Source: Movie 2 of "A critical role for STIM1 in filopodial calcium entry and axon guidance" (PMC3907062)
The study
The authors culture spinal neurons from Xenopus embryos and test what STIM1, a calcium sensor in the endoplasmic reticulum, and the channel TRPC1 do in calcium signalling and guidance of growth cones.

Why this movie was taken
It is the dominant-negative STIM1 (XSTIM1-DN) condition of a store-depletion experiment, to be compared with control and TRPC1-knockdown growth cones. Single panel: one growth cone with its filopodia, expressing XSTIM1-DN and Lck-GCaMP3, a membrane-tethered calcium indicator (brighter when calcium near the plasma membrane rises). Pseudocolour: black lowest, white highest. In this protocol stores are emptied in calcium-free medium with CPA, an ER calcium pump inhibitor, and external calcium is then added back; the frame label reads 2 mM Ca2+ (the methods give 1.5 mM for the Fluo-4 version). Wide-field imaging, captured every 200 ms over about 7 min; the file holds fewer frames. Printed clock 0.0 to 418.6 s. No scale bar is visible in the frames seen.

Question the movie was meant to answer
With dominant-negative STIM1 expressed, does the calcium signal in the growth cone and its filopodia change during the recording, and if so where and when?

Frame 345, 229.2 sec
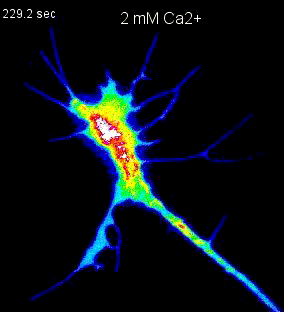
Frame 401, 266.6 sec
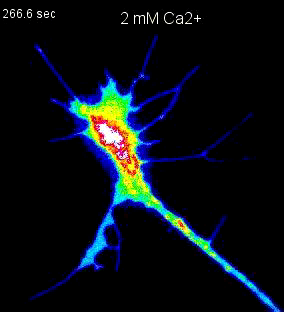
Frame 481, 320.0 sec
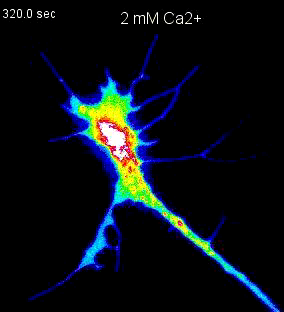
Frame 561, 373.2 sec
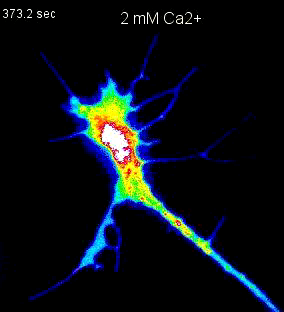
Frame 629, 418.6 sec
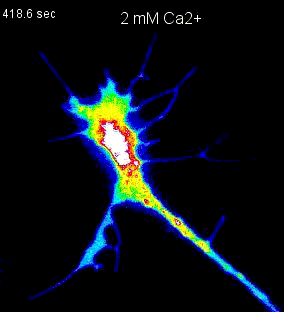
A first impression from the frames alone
Late brightening confined to the proximal shaft while the side branch and distal shaft stay flat. Seen: the near shaft brightens in steps, mostly by about 210 s and again later. The notes put it at about 70% above its pre-label level. The side branch, which leaves the growth cone base and shares the same bath, keeps nearly the same signal and shape, and the distal shaft changes little. Inference: bath calcium, exposure or lamp drift should not select one segment. Either reporter-rich membrane or organelles accumulate there, or residual calcium entry or poor clearance persists there despite XSTIM1-DN. The second reading would mean calcium entry that is less sensitive to STIM1 in the axon than in the filopodia. This goes beyond the question asked of this cell.

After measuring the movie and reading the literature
Near axon brightens slowly; cause cannot be separated
In one nerve growth cone with blocked STIM1, the stretch of axon just behind the tip slowly becomes about one and a half times brighter while its side branch and the farther axon stay nearly flat; the slow, patchy pattern looks more like a local build-up of tagged membrane than like the one clear calcium signal in these movies, but the movie cannot prove either.

The movie cannot tell membrane amount from calcium: it has no calcium-insensitive marker and no depth information. What is seen, in one cell, is a real and local brightening. From the neck to the base of a small side process the decoded signal rises by 50-58%, while the farther axon gains 3-4% and the side branch 1%. Two details of the first report change. Only about 43% of the gain is present by about 216 s, the rest being a slow climb. And the shaft is not alone: the growth cone centre gains 37% while the front lobe and right filopodia lose over 40%.

A global change of light or display is excluded by the flat side branch and far axon. In-plane thickening is unlikely because the width hardly changes.

What does calcium look like with this reporter? In Movie 1, one control cell, the late transient lights the whole imaged shaft together, two- to threefold, and decays. Nothing like it occurs here; the rise is slow, includes patches that drift and stall, and does not decay. Slow patchy shaft changes also occur in the three movies filmed without calcium add-back. A slow sustained calcium rise would not need to resemble a transient, so this argues against calcium without excluding it. The paper's cytosolic dye helps a little: its one XSTIM1-DN example keeps a dim axon five minutes after add-back, while the control axon brightens.

The simple transport story also failed its tests. The front lobe was not losing signal when the shaft stepped up, and their rates rise and fall together rather than oppositely. A neck-side loss matched by a gain farther along happened once, and shuffled data give that 17-19% of the time. The order of arrival is weak, part of the gain is diffuse, and the summed signal grows by 17%.

The best reading, at about even odds, is a local build-up of reporter-bearing membrane or organelles of unknown origin; slow calcium (25%) and a change of depth or focus (20%) remain open. Xenopus spinal growth cones are known to carry retrieved membrane to their centre, with tubules reaching into the shaft (PMC3337222). What is left as new is one segment-limited brightening in one cell. The source paper measures neither shaft nor branch here. A calcium-insensitive Lck fluorophore imaged in the same cell would decide.

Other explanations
Residual or local calcium entry, or poor clearance, in the near axon (about 25%). For: most of the rise follows the label, it is partly diffuse, front-lobe transfer failed its test, and the Fluo-4 mean for XSTIM1-DN growth cones creeps to about 130% at 4 min in Fig 2C (read off the plot). Against: about 100 s delay, no synchronous band or decay, an abrupt boundary in continuous cytoplasm, and the 1 XSTIM1-DN example in Fig 2B, whose axon stays at the lowest colour at 5 min while the 1 control axon turns green-yellow. A slow sustained calcium rise would not have to resemble Movie 1's transient.
Shaft thickening in depth, or local focus shift (about 20%). For: wide-field sums scale with depth, the rise is partly diffuse, and the neighbouring growth cone reshapes. Against: in-plane width nearly constant; far shaft and side branch unchanged.
Exposure, lamp drift or display scaling (under 5%): a global gain cannot leave the side branch at 1.01 and far shaft at 1.04.

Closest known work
PMC3337222 (opened): Xenopus spinal growth cones; peripheral tubules and vesicles move back to the centre at about 10 um/min, central tubules extend into the axonal shaft, occasional transport exceeds 60 um/min. Same: neuron type, membrane moving centrally and reaching the shaft. Different: FM dye and dextran, no STIM1-DN or store depletion, no build-up measured in one axon segment. What is left as new: only the slow segment-limited brightening in one XSTIM1-DN cell.
PMC3907062 (source, opened): Fluo-4 store-operated entry largely abolished by XSTIM1-DN in growth cones; no shaft measurement.
PMC5427517 (not opened, abstract only): retrograde flux of membrane-derived endosomes in axons.
Two searches on store-operated or STIM1-independent entry in the axon shaft gave no match in titles or abstracts.

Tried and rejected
- Global gain or drift: rejected.
- In-plane thickening: width nearly constant.
- Front lobe as the direct source of the step: wrong timing and sign.
- Travelling load at 200-214 s: one event, chance 17-19%; lag order weak. Earlier claimed as support, now set aside.
- Lumps-only accumulation: rejected, a diffuse part exists.
- Spatial unevenness of the log ratio as a calcium discriminator: useless, Movie 1's true transient is as uneven (sd 0.18 versus 0.12).
- Closed signal budget: does not close, about +17%.
- Growth cone centre as receiver of front-lobe loss: rates correlate negatively, -0.2 to -0.4, at most lags, compatible with transfer inside the growth cone but not tested for chance.
- Tracking single particles through the step: not resolvable.

